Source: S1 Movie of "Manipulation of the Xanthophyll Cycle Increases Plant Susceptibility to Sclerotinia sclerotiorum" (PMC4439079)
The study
The authors inoculate Arabidopsis leaves with the necrotrophic fungus Sclerotinia sclerotiorum, image chlorophyll fluorescence, and test whether infection affects non-photochemical quenching (NPQ, a measure of excess light energy dissipated as heat), the xanthophyll cycle and plant defence.

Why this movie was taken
It is part of the basic description of NPQ in infected leaves, here under different actinic light intensities. One leaf is shown (probably wild-type Col-0 with wild-type fungus; not stated for this movie). Leaves were inoculated with agar plugs carrying mycelium, then dark-adapted for 1 h before measurement. Images come from an Imaging-PAM chlorophyll fluorometer. Colour is a false-colour code for NPQ (probably displayed as NPQ/4), from zero (black) through red, orange, yellow, green and blue to one (purple); it is not the leaf's real colour. The printed label PAR is light intensity in µmol photons m-2 s-1, not time. Pictures were taken 20 s apart; many movie frames are repeats. The inoculated site is not marked, and no scale bar is given.

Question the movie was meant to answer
How does NPQ vary with light intensity in different parts of an inoculated leaf, and do inoculated and un-inoculated regions differ?

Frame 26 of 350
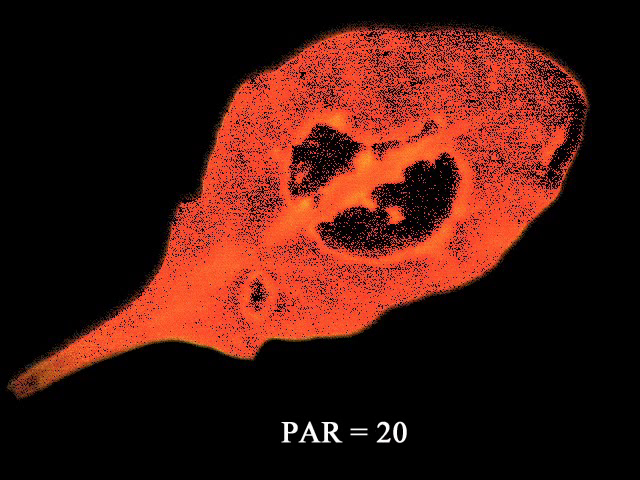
This is a detached-looking Arabidopsis leaf whose mesophyll chloroplasts must balance the light they absorb against the light they can use, while *Sclerotinia*, a necrotroph that kills tissue with oxalic acid and wall-degrading enzymes, probably occupies part of the blade. In healthy chloroplasts, electron transport pumps protons into the thylakoid lumen. When light outruns carbon fixation, lumen acidification activates PsbS and the enzyme converting violaxanthin to zeaxanthin, and the photosystem II antennae shed energy as heat. Raising the light tests whether every region can engage this brake.

In the dark reference image the whole leaf reads zero, which is so by definition because NPQ is calculated against it. At PAR 20 the brake comes barely on: most of the blade and petiole rise just above zero, with many scattered zero readings, because dim light drives few protons. Two large areas flanking the midrib stay essentially at zero. Together they make one roundish patch crossed by the midrib, inside a slightly higher rim, so they are probably the footprint of a single inoculation plug. A small spot near the base and a strip at the tip margin also stay low. Zero NPQ could mean dead photosystems or simply relaxed, functional ones; brighter light should help separate these.

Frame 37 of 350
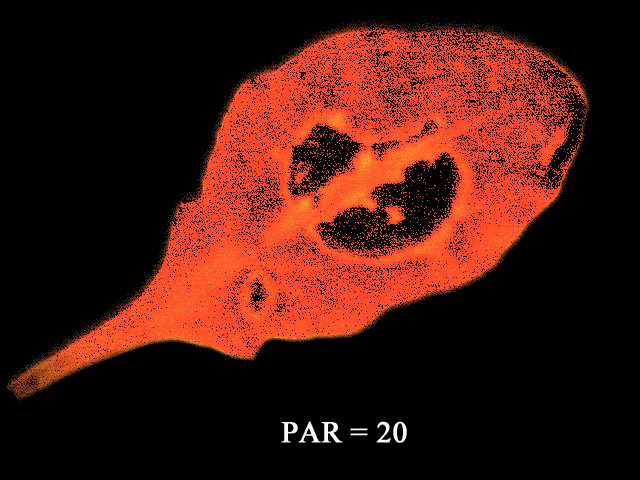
The leaf shows no new response here. PAR is still 20, and NPQ keeps the same pattern down to the individual zero-value pixels scattered through the mesophyll, so this is almost certainly the same measurement held on screen. It therefore cannot show that the chloroplasts have reached a steady state, or that the lesion has stopped spreading.

The low-light baseline stands: most of the blade dissipates very little energy as heat, the two areas flanking the midrib read essentially zero, and the tissue bordering them sits slightly higher. The single zero pixels in the rest of the blade probably reflect NPQ close to the measurement floor rather than scattered dead cells. Whether the zero-NPQ areas can still build a proton gradient and engage the brake remains open until the light increases.

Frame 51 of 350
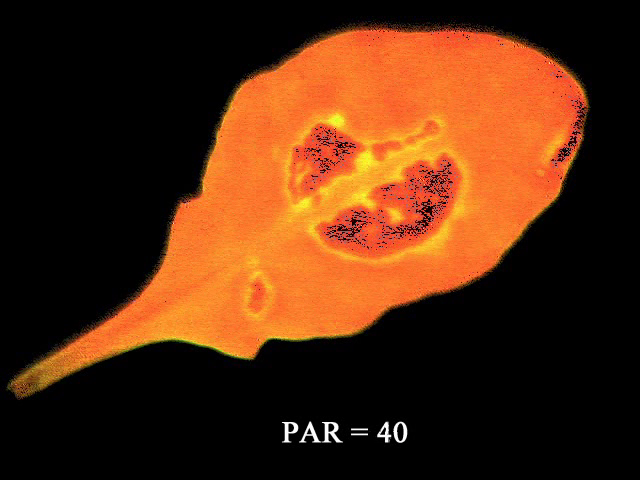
Doubling the light to PAR 40 makes chloroplasts across most of the leaf engage the brake more strongly. NPQ rises throughout the blade and petiole, and the scattered zeros in the mesophyll almost disappear, supporting the view that they were near-floor readings rather than dead cells. With pictures 20 s apart, fast PsbS-dependent quenching probably dominates over slower zeaxanthin build-up, although time in the light has increased too.

The response is uneven. Tissue bordering the two large areas, and the midrib region between them, rises most. These cells probably still pump protons but use less ATP and NADPH in carbon fixation, so their lumens acidify at lower light; fungal stress could cause this, but the movie does not identify the cause. The large areas lift only slightly, with zeros persisting mainly in their interiors, while the small basal spot now reads above zero. Some photosystem II function may therefore survive there, though weak fluorescence from damaged tissue would also make small NPQ values unreliable.

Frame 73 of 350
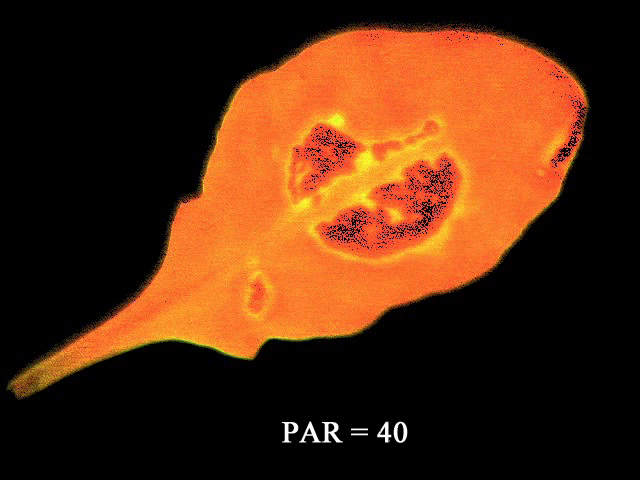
The leaf shows no further response: PAR is still 40, and both the blade and the two areas flanking the midrib keep the same NPQ. The slightly crisper zero pixels inside those areas are within compression flicker, so they do not show more photosystems failing. This is most likely one measurement held on screen, and it cannot tell us whether NPQ has reached steady state at this light or whether slower zeaxanthin build-up is continuing.

The held map does show that the small basal spot repeats the pattern of the large areas, with a low-NPQ centre inside a raised rim, and the tip-margin strip has a partial raised border on its inner side. Badly impaired tissue bordered by stressed but still energised chloroplasts could explain all of these. Whether the smaller sites are separate infections or other damage is not shown, since the inoculation points are unmarked.

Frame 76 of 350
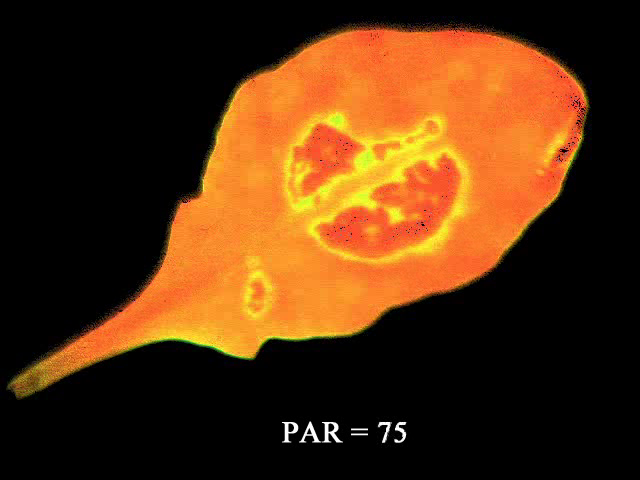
At PAR 75 the cells bordering the lesion-like areas pull further ahead of the rest of the leaf. NPQ climbs clearly in both large rims, in the tissue flanking the midrib and around the basal spot, whose ring is now distinct, while most of the blade gains only slightly. These border chloroplasts therefore still build a proton gradient, and probably reach the limit of their carbon fixation at lower light than distant mesophyll. Stomatal closure or fungal stress metabolites could cause this, but neither is measured. The rims stay in place, so this is a light response, not lesion spread.

Inside the large areas most zeros disappear, though NPQ remains the lowest in the blade, and a few small islands rise higher, probably pockets of less damaged cells. This weakens the idea of uniformly dead photosystems: some PSII probably still responds, although weak fluorescence or light scattered from the rims could contribute. The tip margin keeps a cluster of zeros.

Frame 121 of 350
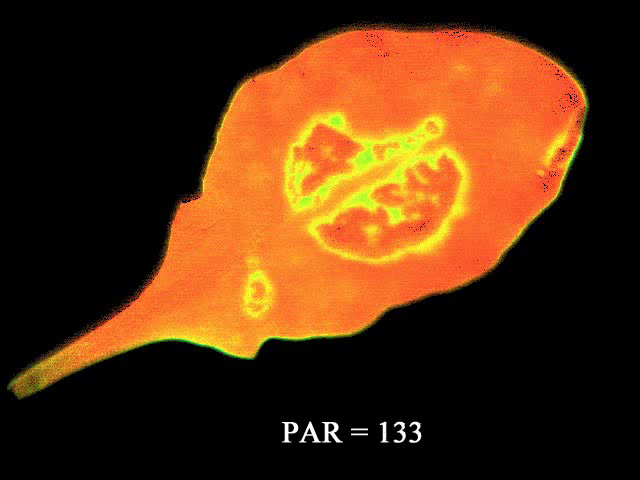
Most of the blade now eases off the brake although the light has nearly doubled, while the lesion-border chloroplasts press it harder. At PAR 133, NPQ drops across the uninoculated mesophyll, from base to tip, most in two small spots near one margin, and a few near-floor zeros return there. The likely explanation is photosynthetic induction. In other Arabidopsis leaves, an hour of darkness inactivates the chloroplast ATP synthase, so even dim light causes a transient NPQ that fades as the enzyme reactivates (PMC5522872); Calvin cycle activation should add to this. The study's companion leaf held at PAR 133 shows the same thing: its blade peaks about 1 min into the light and then falls without any change in intensity.

This revises my earlier reading of the blade's rise as mainly a response to light intensity: time since darkness matters too.

Inside the patch, NPQ climbs in the rims, beside the midrib and most in the interior islands; zeros thin out and the basal spot's centre starts to fill in. These cells probably induce ATP synthase or carbon fixation late, through stomatal change or fungal damage, so their lumens stay acidic. Lesion interiors now sit close to the healthy blade, so low NPQ alone cannot distinguish impaired photosystems from efficient ones.

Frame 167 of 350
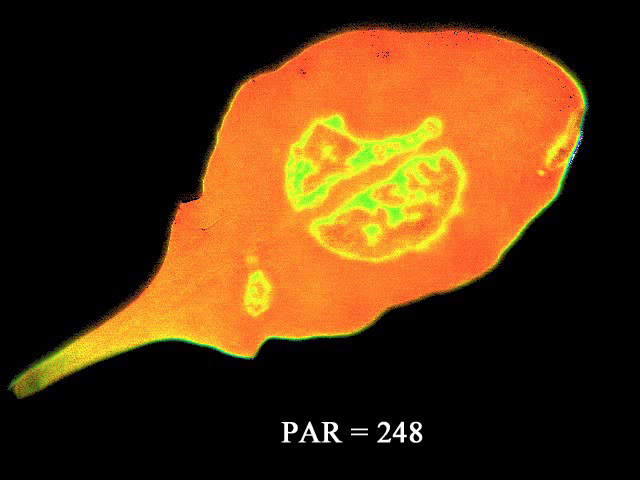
The distant mesophyll takes up more light with even less braking at first, then starts to brake again, while surviving pockets within the lesion-like areas dissipate more throughout. At PAR 204 blade NPQ sinks slightly further to its lowest since the early rise, and near-floor zeros along one margin are at their most numerous; at 248 it recovers and they thin out. This fits induction finishing at about 80 s in the light, with light only then beginning to outrun carbon fixation. The petiole does not share the dip and climbs steeply, probably because its photosynthetic capacity is lower.

Inside the large areas, islands and inner borders rise and join up, and the last zeros vanish. Nearly all of the interior now reads above the distant blade, so PSII there probably still responds to a proton gradient, although weak signal remains a caveat. Meanwhile the outer rims narrow slightly and the midrib strip between the areas eases toward blade values. My earlier account of border cells as uniformly poor at induction was too simple: the outermost probably induce late, while those further in stay limited.

The extreme values along the tip edge are probably a leaf-movement artefact, not strong quenching.

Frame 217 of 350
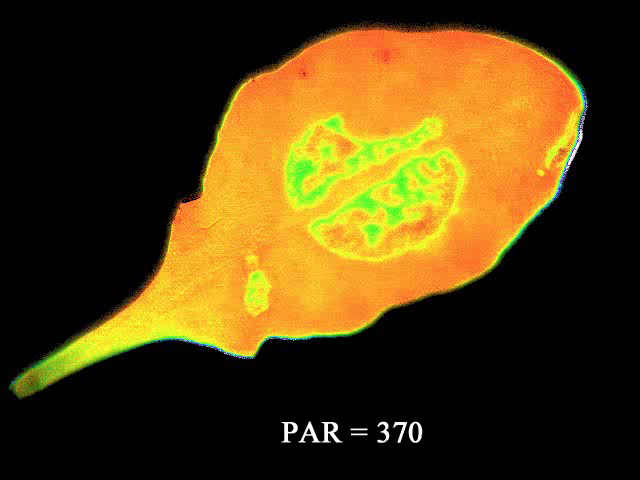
Healthy mesophyll is now applying the brake in earnest, so light has probably begun to outrun its induced carbon fixation. From PAR 248 through 297 to 370, NPQ steps up across the whole blade, most toward the base and petiole and least at the tip and margins, and the last zeros near the tip all but vanish. This direction supports light excess over the earlier induction transient. Zeaxanthin could be adding to it by now, but the movie cannot separate it from PsbS-dependent quenching.

Inside the large areas the high-NPQ islands strengthen and spread, gaining more than the blade does, while the outer rims rise less than the blade beside them, so the blade is partly catching up with the rims. The strongest response now lies within the lesion-like tissue, as in the basal spot, whose once-low centre has filled in. This weakens my picture of badly impaired centres ringed by energised cells: many inner cells probably retain a proton gradient but use its energy poorly. Some interior pockets stay near the values of the adjacent blade, perhaps with more damaged PSII.

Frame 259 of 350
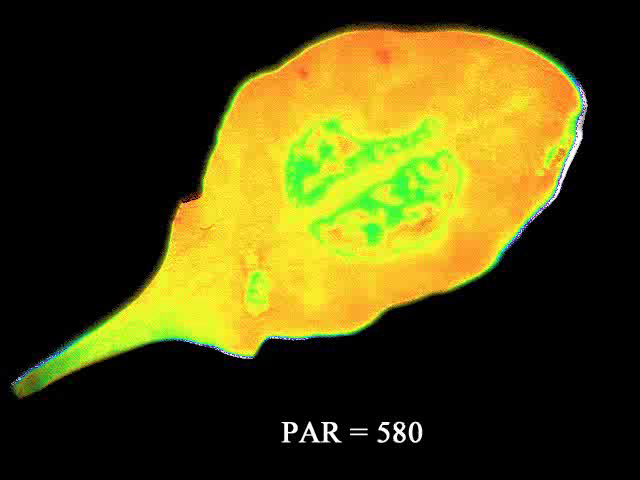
Healthy mesophyll and infected-looking tissue both add heat dissipation at each increase in light, and the islands inside the lesion-like areas add most. From PAR 370 through 455 to 580, NPQ steps up across the blade, more toward the petiole and around the midrib, while the tip and margins lag. This fits carbon fixation nearing its limit, so extra light acidifies the lumen; accumulating zeaxanthin may also contribute, since time in light rises too.

The islands climb at both steps, so their electron transport still sustains a growing proton gradient and shows no ceiling. The outer rims now rise roughly in step with the blade beside them and stay above it. The low interior pockets also rise, about as much as the blade, so they too probably keep some working PSII. They stay the weakest part of the patch and overlap the adjacent mesophyll; the lowest, near the distal border, sits just below it but not below more distant mesophyll. Limited electron transport or a smaller gradient could hold them back, but values this close to healthy tissue cannot identify damage. The basal spot keeps pace with its surroundings.

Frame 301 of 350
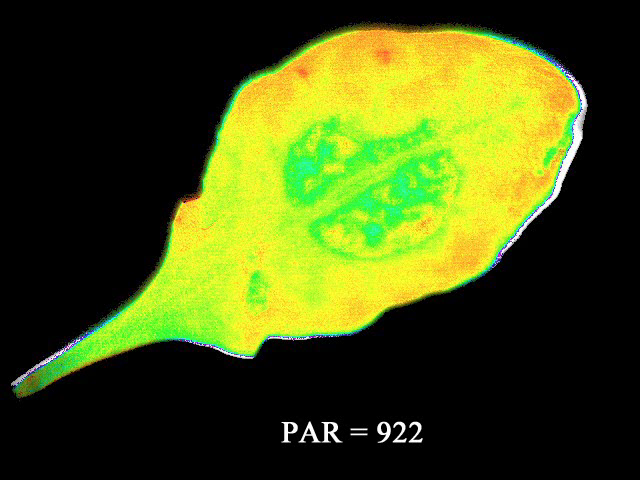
Chloroplasts in nearly every region press the brake harder as light increasingly exceeds what they can use. NPQ steps up from PAR 580 to 725 and again at 922, across the blade and into the petiole, with the base and midrib ahead of the tip and margins. Saturated carbon fixation and a more acidic lumen probably drive this, with accumulating zeaxanthin a possible contributor.

The islands inside the large areas again gain most and hold the highest NPQ in the blade away from its edges, and the midrib strip and rims rise with them. The interior pockets rise too, so they probably retain some working PSII, but they gain a little less than the tissue beside them, and the one near the distal border remains lowest.

Two small spots near one margin lag far more. They matched the blade at PAR 40 and then fell furthest when it relaxed, so their PSII and brake worked at the start. Cells that use light unusually well, or that hold only a weak proton gradient, could explain them, but NPQ alone cannot tell.

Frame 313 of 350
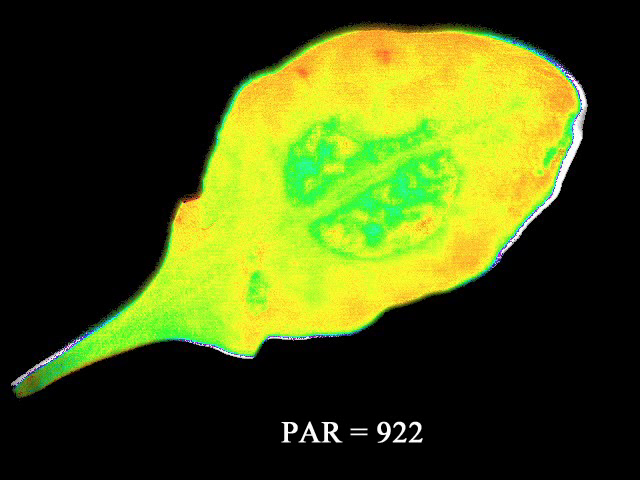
The leaf shows no new response: PAR is still 922, and blade, midrib strip, islands and interior pockets all keep the same NPQ, with only compression-level softening. This is almost certainly one measurement held on screen, so it cannot tell us whether zeaxanthin is still accumulating or whether the brake has reached its limit at this light.

The held map shows the lesion-like tissue as a mosaic at high light. Islands with the strongest quenching in the blade interior lie directly against pockets that read like the blade just outside the patch, so neighbouring cells probably differ in how far infection has affected them. One caution applies to the low pockets: NPQ is calculated against each region's own dark-adapted fluorescence. If stress had left some quenching in place through the hour of darkness, those cells would appear to brake less than they do. This is a real possibility, because in the study's companion leaves a similar patch stays above the blade for about 2 min or more after the light goes off. PSII damage is therefore only one explanation, and maximum fluorescence or Fv/Fm images would be needed to choose.

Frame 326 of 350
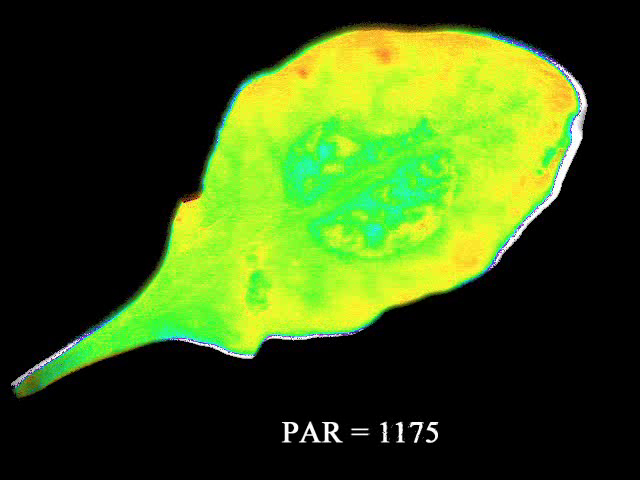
Chloroplasts across most of the leaf still have braking capacity in reserve. At PAR 1175, NPQ rises again in the blade, midrib strip, rims and islands, so no general ceiling has been reached. The likely cause is still a more acidic lumen as light exceeds what carbon fixation can use, perhaps with more zeaxanthin. The base and the tissue around the midrib gain most, while the tip, margins and the two small low spots near one edge lag.

Within the lesion-like areas the mosaic sharpens. The islands reach the strongest quenching in the blade interior, so their electron transport still supports a large proton gradient. The low pockets gain less than the blade immediately outside the patch and now fall slightly below it, though not below distant mesophyll. This probably reflects a limited gradient, PSII damage or quenching retained from before the measurement. The basal spot also rises a little less than its surroundings, but stays above them. The inoculated-looking tissue is therefore not uniform in NPQ: its response depends on both light level and local cell condition.

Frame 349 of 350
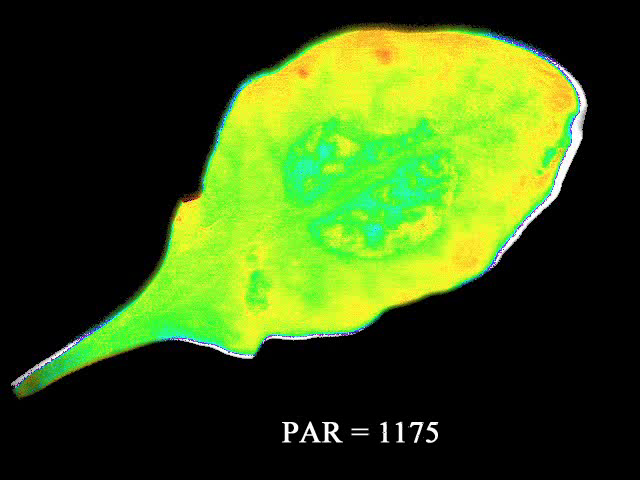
The leaf shows no further response: PAR is still 1175, and blade, midrib strip, islands and low pockets keep the same NPQ apart from compression-level grain. This is almost certainly the last measurement held on screen. My previous note's "capacity in reserve" therefore applies only to the step from 922; whether the brake would saturate above 1175 is untested.

Across the whole series, the lesion-border chloroplasts engaged heat dissipation at lower light than distant mesophyll, which relaxed its brake for about 40 s as photosynthesis induced and probably used most of its absorbed energy until carbon fixation became limiting. The inoculated-looking tissue started below the blade, climbed at every step and passed it by PAR 204. The blade then rose too but did not catch up with the islands, leaving a mosaic of the strongest interior quenching beside pockets near blade level. Fungal stress on carbon fixation and local PSII damage could explain this, but light and time rose together, and one leaf without a mock-inoculated control cannot separate infection from wounding or plug effects.

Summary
Chloroplasts dissipate excess light as heat when electron transport acidifies the thylakoid lumen, activating PsbS and zeaxanthin formation. At 20 s per light step, the rise from PAR 20 to 1175 took about 4 min, so this is a rapid response, not a series of steady states. The dark reference reads zero everywhere by definition. At PAR 20 (frame 26) the blade barely quenched, and two lesion-like areas, probably one round plug footprint crossed by the midrib, stayed near zero inside slightly raised rims. By PAR 75 (frame 76, about 40 s later) the rims led the blade. At PAR 133 (frame 121, about 1 min) blade NPQ fell while the rims and islands rose, and it was lowest at PAR 204 (about 80 s), probably because ATP synthase and early carbon fixation were being activated. By PAR 248 (frame 167, about 100 s) nearly all the lesion-like interior exceeded the distant blade, which had begun to rise again. By PAR 1175 (frame 349) nearly all regions reached their highest NPQ, and the islands the highest in the blade interior. The lesion-like outlines stayed in place, so light and induction, not visible spread, drove the changes.

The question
The movie answers this partly. NPQ generally rises with light, but differently by region. Distant mesophyll rises slightly, dips at PAR 133 and 204 (frames 121 to 145), then climbs through PAR 1175 (frame 349). Presumed inoculated tissue starts at zero inside raised rims (frames 26 and 73), rises at every step without a dip, exceeds the distant blade almost throughout by PAR 248 (frame 167), and remains a mosaic at PAR 922 to 1175 (frames 301 and 349). The regions therefore differ: inoculated-looking tissue is lower at the dimmest light and mostly higher afterwards, and the blade does not catch up with it at high light. The sign depends on the light regime: in the study's companion leaf held at PAR 725, much of a similar patch stays below the blade for the whole 4 min. The inoculation site is unmarked, light and time rise together, and there is one leaf without a mock control, so attributing the difference to infection is an inference.

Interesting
1. The blade's NPQ dips as light rises to PAR 133 and 204, but the lesion-like interior's does not. The companion leaf at constant PAR 133 repeats this: its blade peaks near 1 min and falls while much of the patch keeps rising, so time in the light, not intensity, can cause the dip. In Arabidopsis, such a transient after an hour of darkness depends on ATP synthase inactivation (PMC5522872). Infected cells may activate ATP synthase or carbon fixation late. I am confident of the pattern and moderately confident of the cause. Electrochromic shift measurements in infected and mock-inoculated leaves would test it.

2. The lesion-like interiors switch from near zero to a mosaic containing the strongest interior quenching. Neighbouring cells may differ in fungal contact, acidity or PSII damage. Acid oxalate is a candidate: in the companion recording, a leaf given oxalate at pH 3.0 quenches more within 20 s than one at pH 7.0, and keeps more after the light goes off. The companion infected patches also relax slowly in darkness, so retained quenching could distort low pockets, as could weak fluorescence. Fv/Fm and raw fluorescence maps, fluorescent hyphae and a cell-death stain on the same leaf would test this, as would an oxalate-deficient fungus and an acid control without oxalate.

3. At high light, the base and petiole quench more than the tip and margins. Lower photosynthetic capacity near the base could explain this, as could systemic stress or uneven illumination. I am confident of the gradient but not its origin. Uninfected leaves, rotated under the lamp, and *npq4* and *npq1* mutants would help separate these.

